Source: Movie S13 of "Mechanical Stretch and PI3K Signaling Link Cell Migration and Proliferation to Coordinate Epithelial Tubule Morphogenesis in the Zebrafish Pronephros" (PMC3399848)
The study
The authors film and perturb the developing kidney (pronephros) of living zebrafish embryos and larvae to ask how collective epithelial migration, cell stretch and cell proliferation relate to each other, using tubule obstruction, mutants and drugs, including the PI3K inhibitor LY294002.

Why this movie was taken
It is part of a drug-washout experiment. 30 µM LY294002 was applied at 30 hpf and removed at 2.5 dpf; recording started 6 hours after removal. The distal tubule of an anaesthetised, agarose-mounted ET11-9/8 kb transgenic fish is shown in one panel, head to the left. Green is GFP marking kidney epithelium ("8 kb" is not explained; it may be the atp1a1a.4:GFP line). The paper mentions GFP-expressing skin cells used as stationary reference points; the scattered dim cells outside the tubule may be these. Each frame is a flattened confocal stack, 20 min apart; the caption says 42 frames, the file has 41. Flashing arrows were added by the authors to point out selected cells. No clock or scale bar is visible in the frames seen.

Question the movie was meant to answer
How do distal tubule cells behave in the hours after the inhibitor is removed, and when and where?

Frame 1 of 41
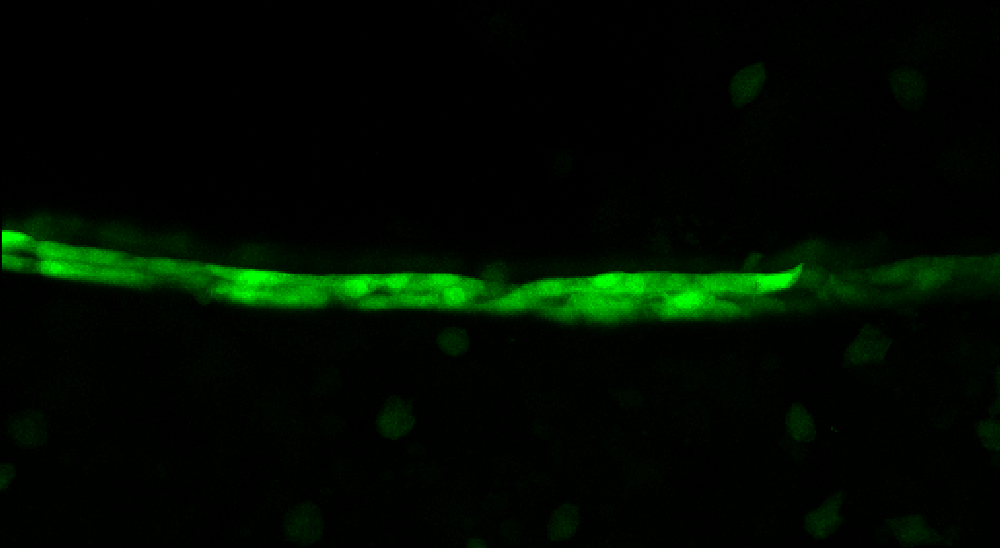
The zebrafish pronephros is a pair of epithelial tubes that carry filtrate from the glomerulus near the head to the cloaca, modifying its salt content on the way. The distal tubule here is a narrow cord of GFP-positive cells joined end to end and side by side. In untreated embryos, once fluid flow begins at about a day, the epithelium is known to migrate collectively toward the head while staying a sealed tube, so the proximal end folds up and the distal cells are drawn out. PI3K signalling supports both cell motility and growth and cell-cycle entry, so removing LY294002 tests which of these behaviours returns, and where. The drug can also hit related kinases such as mTOR.

Some six hours into recovery, the tubule is continuous and its cells lie flat and elongated along its axis, consistent with stretch, though one frame cannot say when they acquired that shape. GFP level varies between neighbours, and one strongly labelled cell tapers to a point at its tailward end, beyond which the epithelium is much dimmer. The compact bright spots could be nuclei, thicker cell bodies or cells rounding for mitosis; only time will separate these. Scattered dim cells outside, probably skin, offer a reference for any migration.

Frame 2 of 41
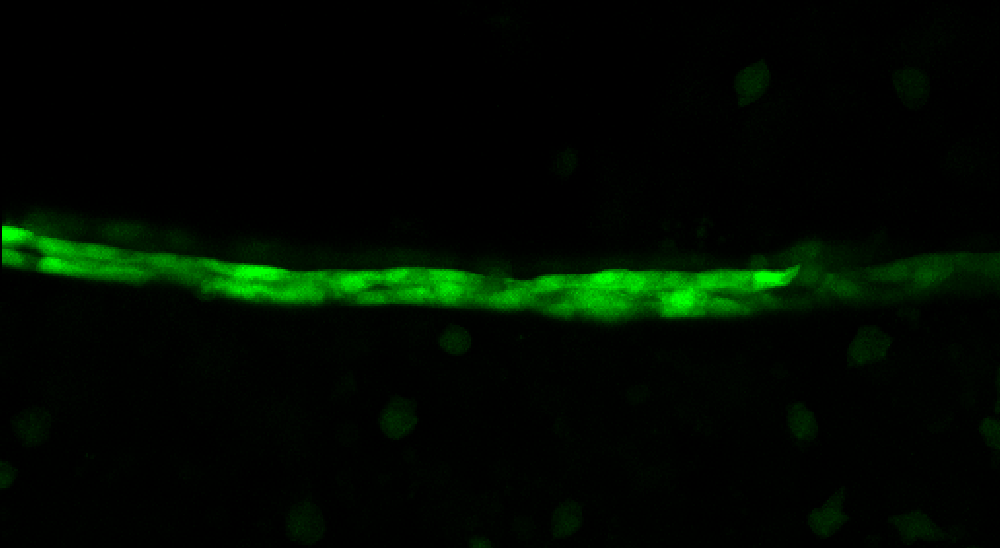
The distal epithelium changes little over these 20 minutes, but it may be creeping toward the head. The scattered reference cells shift slightly tailward, probably drift of the fish, while the pointed end of the strongly labelled cell and cell bodies along the whole cord shift slightly headward. Relative to the reference cells the bodies advance by only about an eighth of a cell body's width, a little less at the headward end than in the middle. If this persists, it would mean that collective migration continues or has resumed six hours after washout. A single step this small could still be a mounting or focus change.

The cells keep their neighbours and remain flat and elongated, so the cord moves or holds as one sheet. One compact, well-outlined cell body now blends with those around it, and the bright cell just headward of the pointed one looks more compact. Neither has split into two, so these may be small changes in shape or in depth within the flattened stack, and I see no division yet.

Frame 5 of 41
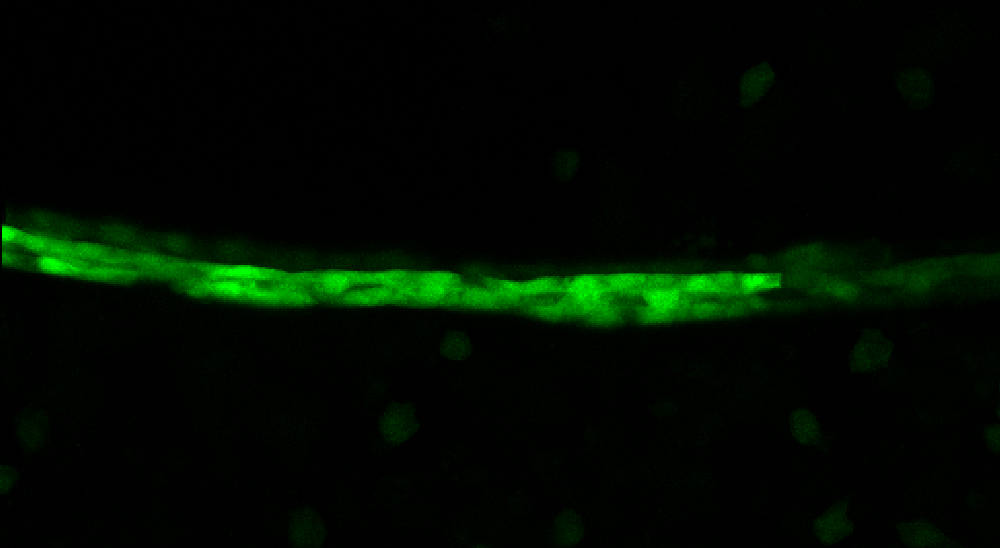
The distal epithelium is migrating toward the head, which supports the earlier tentative reading. Over this hour the strongly labelled end cell, the compact bright cell near it and the cell bodies farther headward all advance by a little over half the width of that compact cell, while the scattered reference cells stay put along the body axis. Neighbours travel together without the cord breaking, as expected of a sheet held by cell junctions. Collective migration is therefore active some seven hours after washout, but without a recording under drug I cannot say that it restarted.

The end cell also loses its drawn-out tailward tip and becomes blunt, perhaps by retracting its rear or turning within the flattened stack. In the mid-distal segment, two bright bodies look more compact, with a darker gap opening between them, possibly a weakly labelled cell or lumen. They could be rounding before mitosis, but neither has visibly divided.

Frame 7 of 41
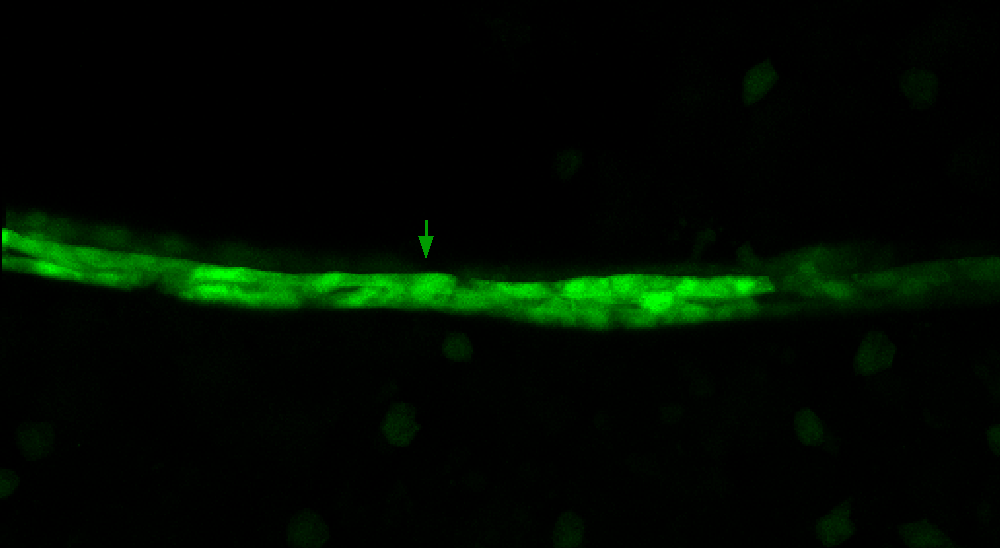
A cell near the middle of the distal segment, which the authors now mark, is probably rounding up to divide. Its body has become thicker and more compact at the tailward end of a strongly labelled stretch, but I see no split into daughters. Epithelial cells commonly round up at mitosis while keeping their junctions, which would let this one divide without opening the tube.

Farther tailward, an unmarked cell may already have divided. The more headward of the two compact bodies swells into a large round body and shows two bright lobes after 20 minutes; after 40 minutes two bodies lie side by side in that wall, above dimmer cytoplasm. Rounding followed by a pair fits mitosis, but cells sliding over one another in depth could look the same. Its compact partner stays whole. The dark gap between them shrinks, so it was unlikely to be a stable stretch of lumen.

The cord keeps migrating headward relative to the skin cells, slightly faster than before, with neighbours together. The end cell tapers again, so its earlier blunting was a passing shape or depth change, not lasting rear retraction.

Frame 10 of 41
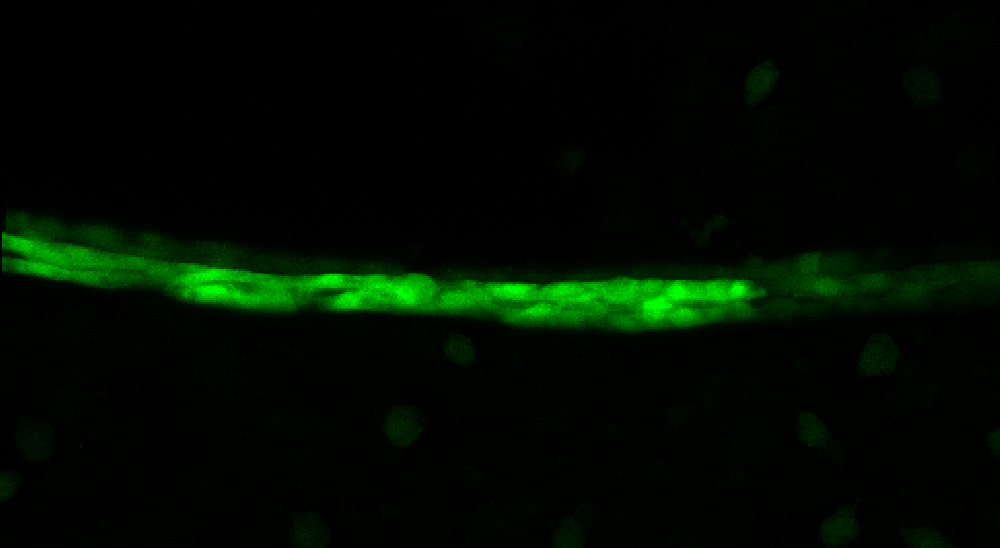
The marked cell is rounding up further, which strengthens the reading that it is preparing to divide. Over this hour its tailward edge draws in toward the head, and its flat outline becomes a smooth dome bulging from the side of the tubule. That fits an actomyosin cortex tightening as adhesion to the basement membrane loosens. I see no cleavage furrow or daughters, so a passing shape change remains possible. The cord shows no break around the cell, so its junctions have probably held.

Migration toward the head continues but is uneven here: bodies just tailward of the marked cell advance clearly past the skin cells, while the brightest compact cell farther back barely moves. Cells within the sheet may be sliding or changing shape as they are carried along. The two bodies left where the unmarked cell rounded stay distinguishable side by side for about 40 minutes, then blur together in the wall. Daughters respreading would do this, so a division there is possible but unproven.

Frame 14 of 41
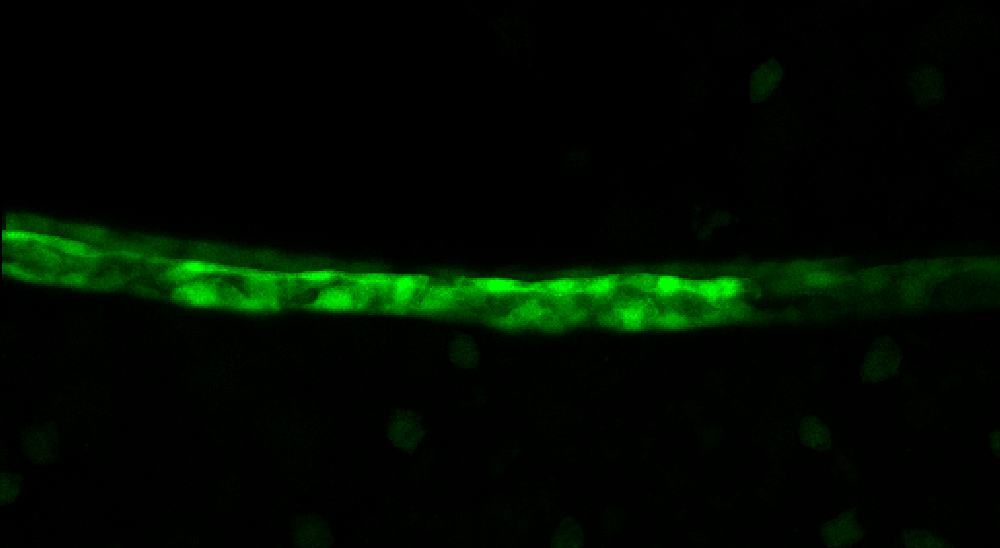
The marked cell may divide early in this interval. Twenty minutes after it stood out as a single smooth dome, its outline steps down as two unequal bumps with a notch between them, as an ingressing furrow could produce. The bulge is then lost, leaving a narrow bright body across part of the wall with a dimmer strip on its tailward side. I cannot show that these are two daughters, so a cell sinking back from mitotic rounding, or a change in depth, remains possible.

The cord keeps migrating toward the head, and the bright compact cell near the tailward end now catches up after barely moving before. Relative to the skin cells it advances by roughly three quarters of its own width over these 80 minutes, about twice as far as the strongly labelled bodies in the opposite wall. Since the cord stays continuous, cells are probably sliding a little past neighbours while remaining joined to them. Farther tailward, a dimmer cell briefly looks round between two brighter neighbours, then becomes hard to outline, without a visible split.

Dark spaces appear along the whole tubule in the latest frame. Because they appear everywhere at once, a shift in imaged depth is likelier than sudden lumen opening.

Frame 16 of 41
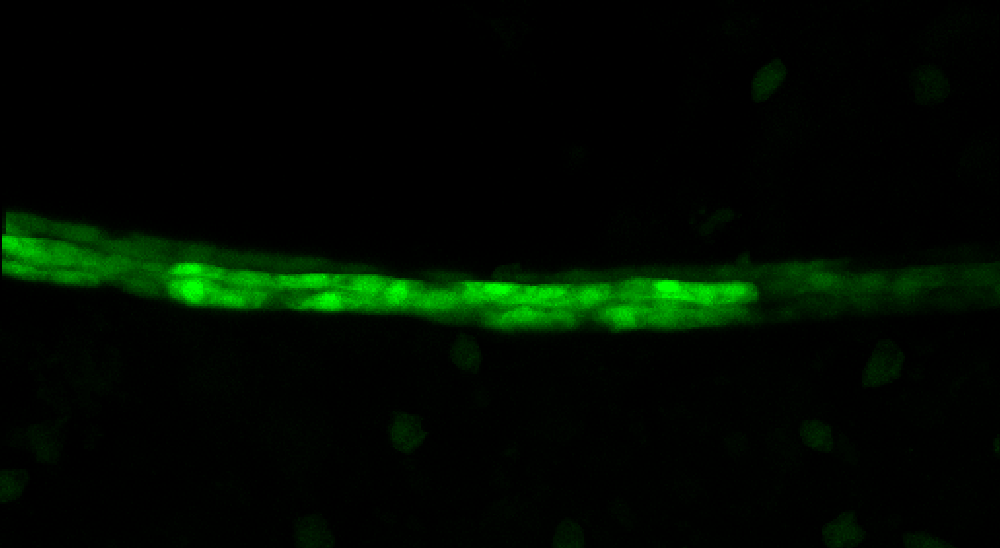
The distal epithelium keeps migrating toward the head as a continuous cord, at about the same pace. Relative to the skin cells, the bright compact cell near the tailward end and the next bright body ahead of it in the same wall each advance by roughly a third of the compact cell's width in 40 minutes. The opposite wall now advances by a similar amount overall, so the earlier difference between the walls was passing, although single bodies still lag or lead and probably slide a little past joined neighbours.

The strongly labelled end cell now reaches farther tailward and ends bluntly, while the bright spot ahead of it still moves slightly headward. The end cell may be stretching between moving and slower neighbours, but changed depth could equally expose more of it.

The dark spaces have mostly closed all along the tubule, which supports a depth shift rather than lumen opening. Where the domed cell was, a single small oval body remains, still without a clear daughter pair. A body at the headward end of the strongly labelled stretch looks rounder, possibly before mitosis, but has not divided.

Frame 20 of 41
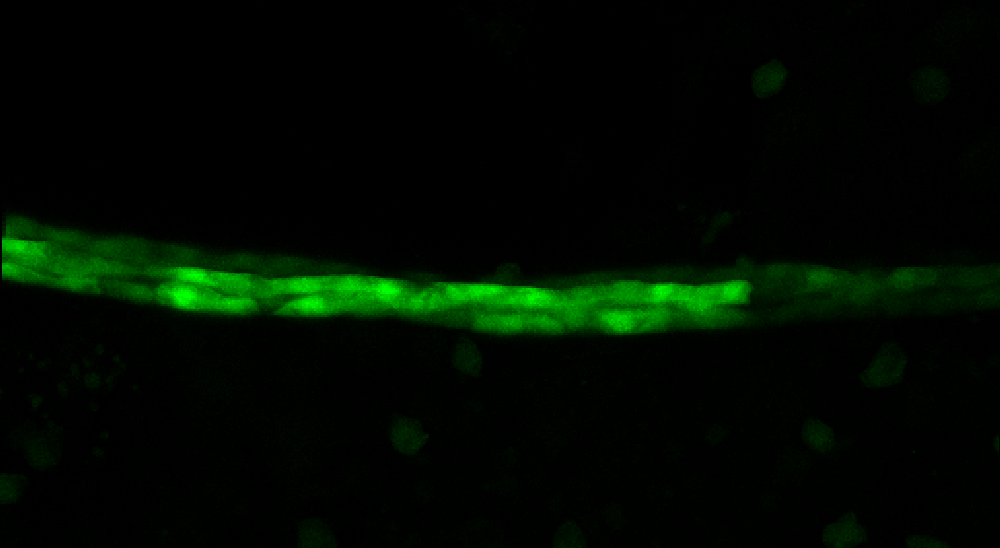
The distal epithelium keeps migrating headward, but unevenly and a little more slowly. Bodies in the middle of the segment advance past the skin cells by nearly half of the compact tailward cell's width in 80 minutes, while those at the headward end of the strongly labelled stretch and the compact cell itself move only slightly. Cells along the cord seem to take turns advancing, probably because junctions transmit pull imperfectly and neighbours stretch or slide before catching up. The end cell's tailward edge draws slightly headward and stays blunt.

The authors mark a second cell in the middle of the segment, a dim oval body just tailward of the small bright one left where the first marked cell domed. It stays a single oval for an hour; in the latest frame an oblique dark line crosses it and leaves two lobes. This may be the start of cytokinesis, though a neighbour overlapping in depth could draw the same line.

The body at the headward end of the strongly labelled stretch stays round for the whole interval without dividing. It is therefore more likely a nucleus or thick cell body than a cell in mitosis, weakening my earlier suggestion. A dark slit now separates the walls along the tubule; changed imaging depth is likelier than lumen opening.

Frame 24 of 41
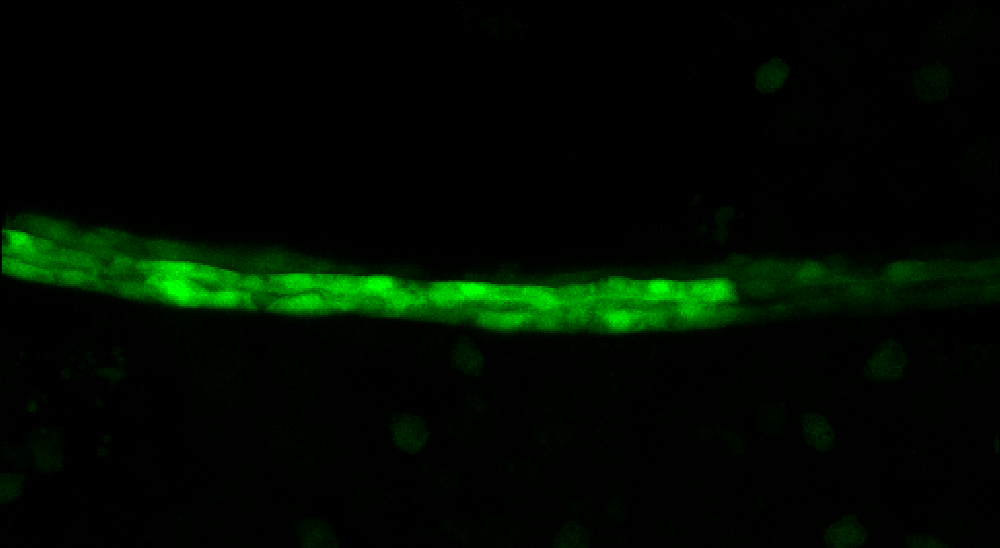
Migration toward the head continues but is slowing, and the pull now shows mainly at the headward end. Relative to the skin cells, bodies there advance by about a third of the compact tailward cell's width in 80 minutes, those in the middle by a quarter, and most tailward bodies by a tenth or so. The strongly labelled end cell is the exception: its blunt edge draws headward by about half that width, mostly in the first 40 minutes, so it closes up on slower neighbours.

The oval cell that showed two lobes may have divided. Within 20 minutes a notch opens in the side of the cord beside it; then one body lies headward and another tailward of a small bright spot, and this arrangement lasts to the end of the interval. The spot could be the bridge between new daughters, but that is a guess, and the tailward body lies against an older neighbour, so the pair is not certain. The cord stays continuous below the notch.

The cell the authors mark next, farther headward, becomes more sharply outlined, with a thick body bulging slightly outward and a tapered headward tip. It is carried along without dividing. Just headward, a dark hollow briefly appears between two bright bodies, then partly closes; a weakly labelled cell or changed depth explains this better than lasting lumen opening.

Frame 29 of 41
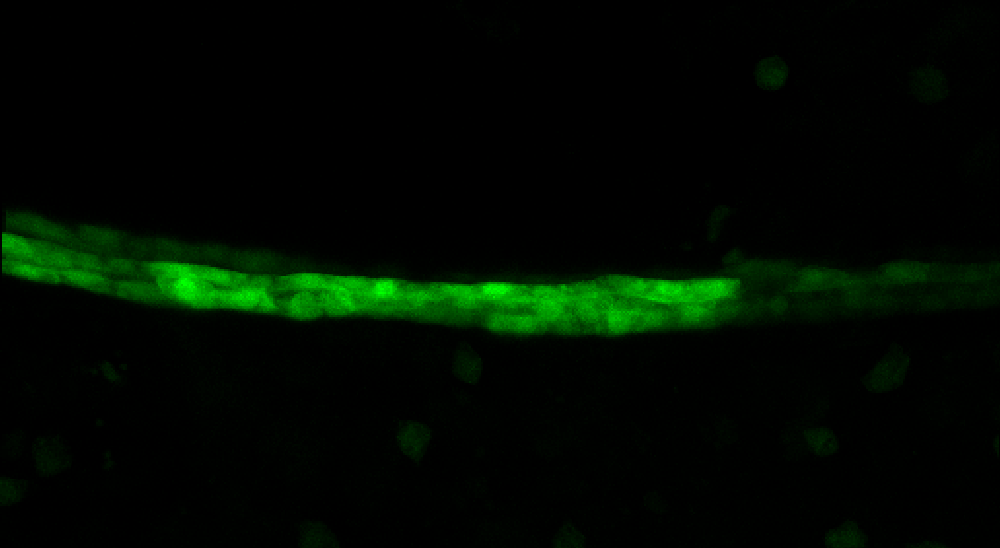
The cell the authors marked in the middle of the distal segment has almost certainly just divided, the clearest case so far of proliferation after washout. Over about 80 minutes its headward taper draws in and its body thickens into a rounded bulge, which by then shows two bright lobes. Within the next 20 minutes two rounded bodies of similar GFP level lie in its place, side by side along the tubule axis with a faint boundary and a notch between them. That order and speed fit mitotic rounding followed by cytokinesis, and a division along the axis would add cells to the tubule's length. A neighbour sliding into view could mimic the pair but would not explain the lobes. The taper I took as a sign of spreading was probably an early stage of rounding.

The wall stays continuous around the pair. Headward migration ends early in this interval and turns into a slight tailward slip: most bodies move back past the skin cells by about a fifth of the compact tailward cell's width, and the end cell's edge stops, then follows by less. The reversal affects cells far from the division, so one mitosis is unlikely to explain it.

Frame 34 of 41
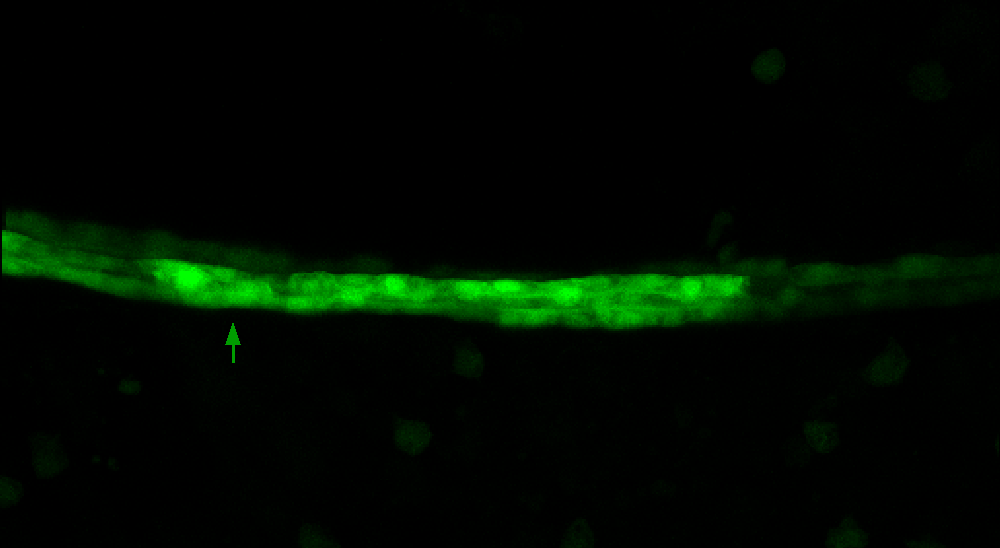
The distal epithelium now slips tailward, most at its tailward end. Over 100 minutes the tailward bodies move back past the skin cells by about half of the compact tailward cell's width, those in the middle by about a quarter, and those at the headward end hardly at all; the end cell's blunt edge also drifts back. The cord is therefore lengthening slightly between a held headward part and a slipping tailward part, not recoiling as one block. A pull from the tail or loss of tailward traction could do this, but the movie reports no force.

The presumed daughters lose their round outlines within 20 minutes, yet a compact body remains on each side of where they met and can be followed through the interval. The two move slightly apart as the tailward one slips back. For about 40 minutes a small bright spot lies between them, perhaps the remnant of their bridge. Daughters respreading after cytokinesis would behave this way, which strengthens the reading of a division, although the tailward body lies close to other cells.

The authors now mark a cell farther headward, just behind the brightest body there. It is a thick oval body in the wall with no furrow visible, so it may be marked ahead of a division.

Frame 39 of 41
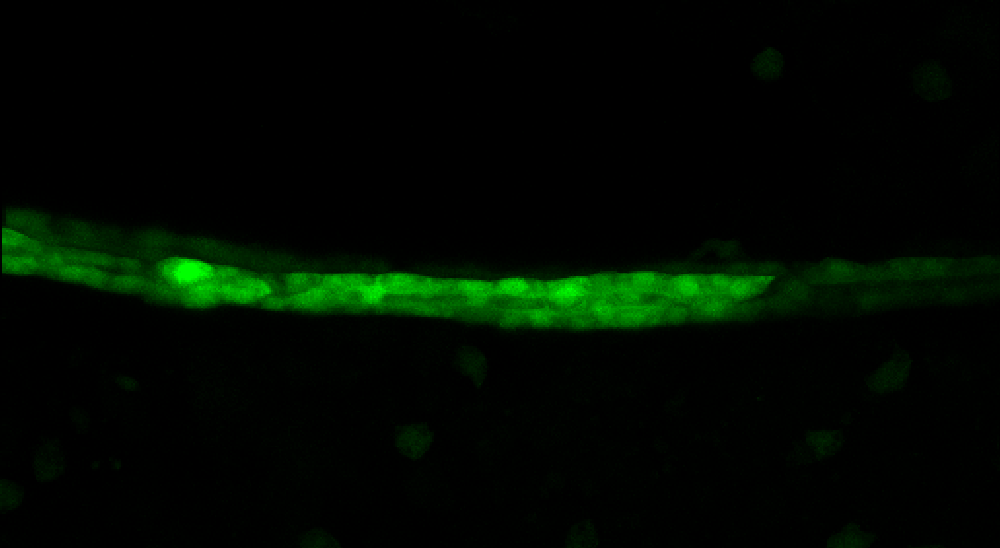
The cell marked behind the brightest body probably divides late in this interval, at the headward end of the strongly labelled stretch. For 40 minutes it is one thick oval. Its tailward edge then draws headward, a narrow bright spot appears between two dimmer lobes, and by the end two bodies of similar GFP level lie along the axis with a darker valley between them. This follows the order of the earlier division in mid-segment. A dimmer body already lay on the headward side, so a neighbour growing more visible could account for half of the pair.

The distal epithelium has otherwise come to rest: neither headward migration nor the tailward slip continues as a collective movement. Most cell bodies hold station with the skin cells, so pull on the cord is probably close to balanced. Local rearrangement goes on. The more tailward of the two presumed daughters in mid-segment slides tailward by most of its own width, while its presumed sister moves much less, so the halt does not lock neighbours together.

The brightest body becomes smoother and more domed, possibly early rounding, but it has looked round before without dividing. The strongly labelled end cell regains its tailward point within 40 minutes and keeps it, while bodies ahead stay put. Either it respreads along the wall or more of its edge enters the imaged depth.

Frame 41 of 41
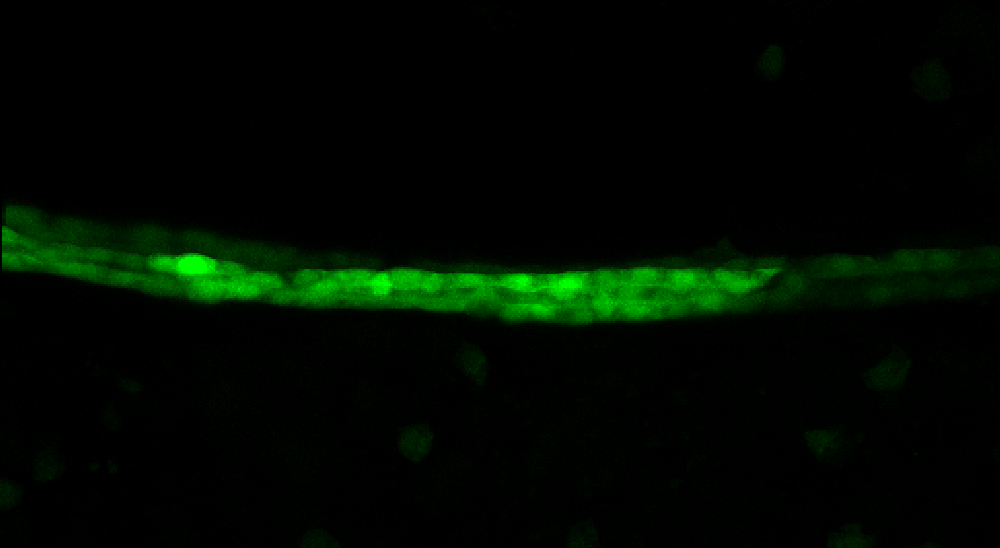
The distal epithelium stays essentially at rest. Bodies in the middle of the segment slip tailward past the skin cells by about a fifth of a cell body's width in 40 minutes, but the tailward bodies and the end cell's point do not follow, so this is local sliding, not a renewed slip of the cord. The whole tubule also shifts a little sideways beneath the skin, probably passive movement of the fish.

The two bodies behind the brightest one stay distinct, which supports the division suggested there. The brightest body flattens from a dome into a spindle with a dimmer headward extension and does not visibly divide, which argues against the mitotic rounding I suggested. The end cell keeps its point.

Over the roughly 13 hours filmed, the cord migrated headward for about the first eight, by some two and a half cell-body widths, then stopped and gave back about a fifth of that without breaking. One division in mid-segment is close to certain, near the turn from advance to slip; another is probable near the headward end, and the first two marked cells each gave a weaker sign of dividing. Migration and division can therefore both occur after washout, but this movie alone cannot show that removal released them.

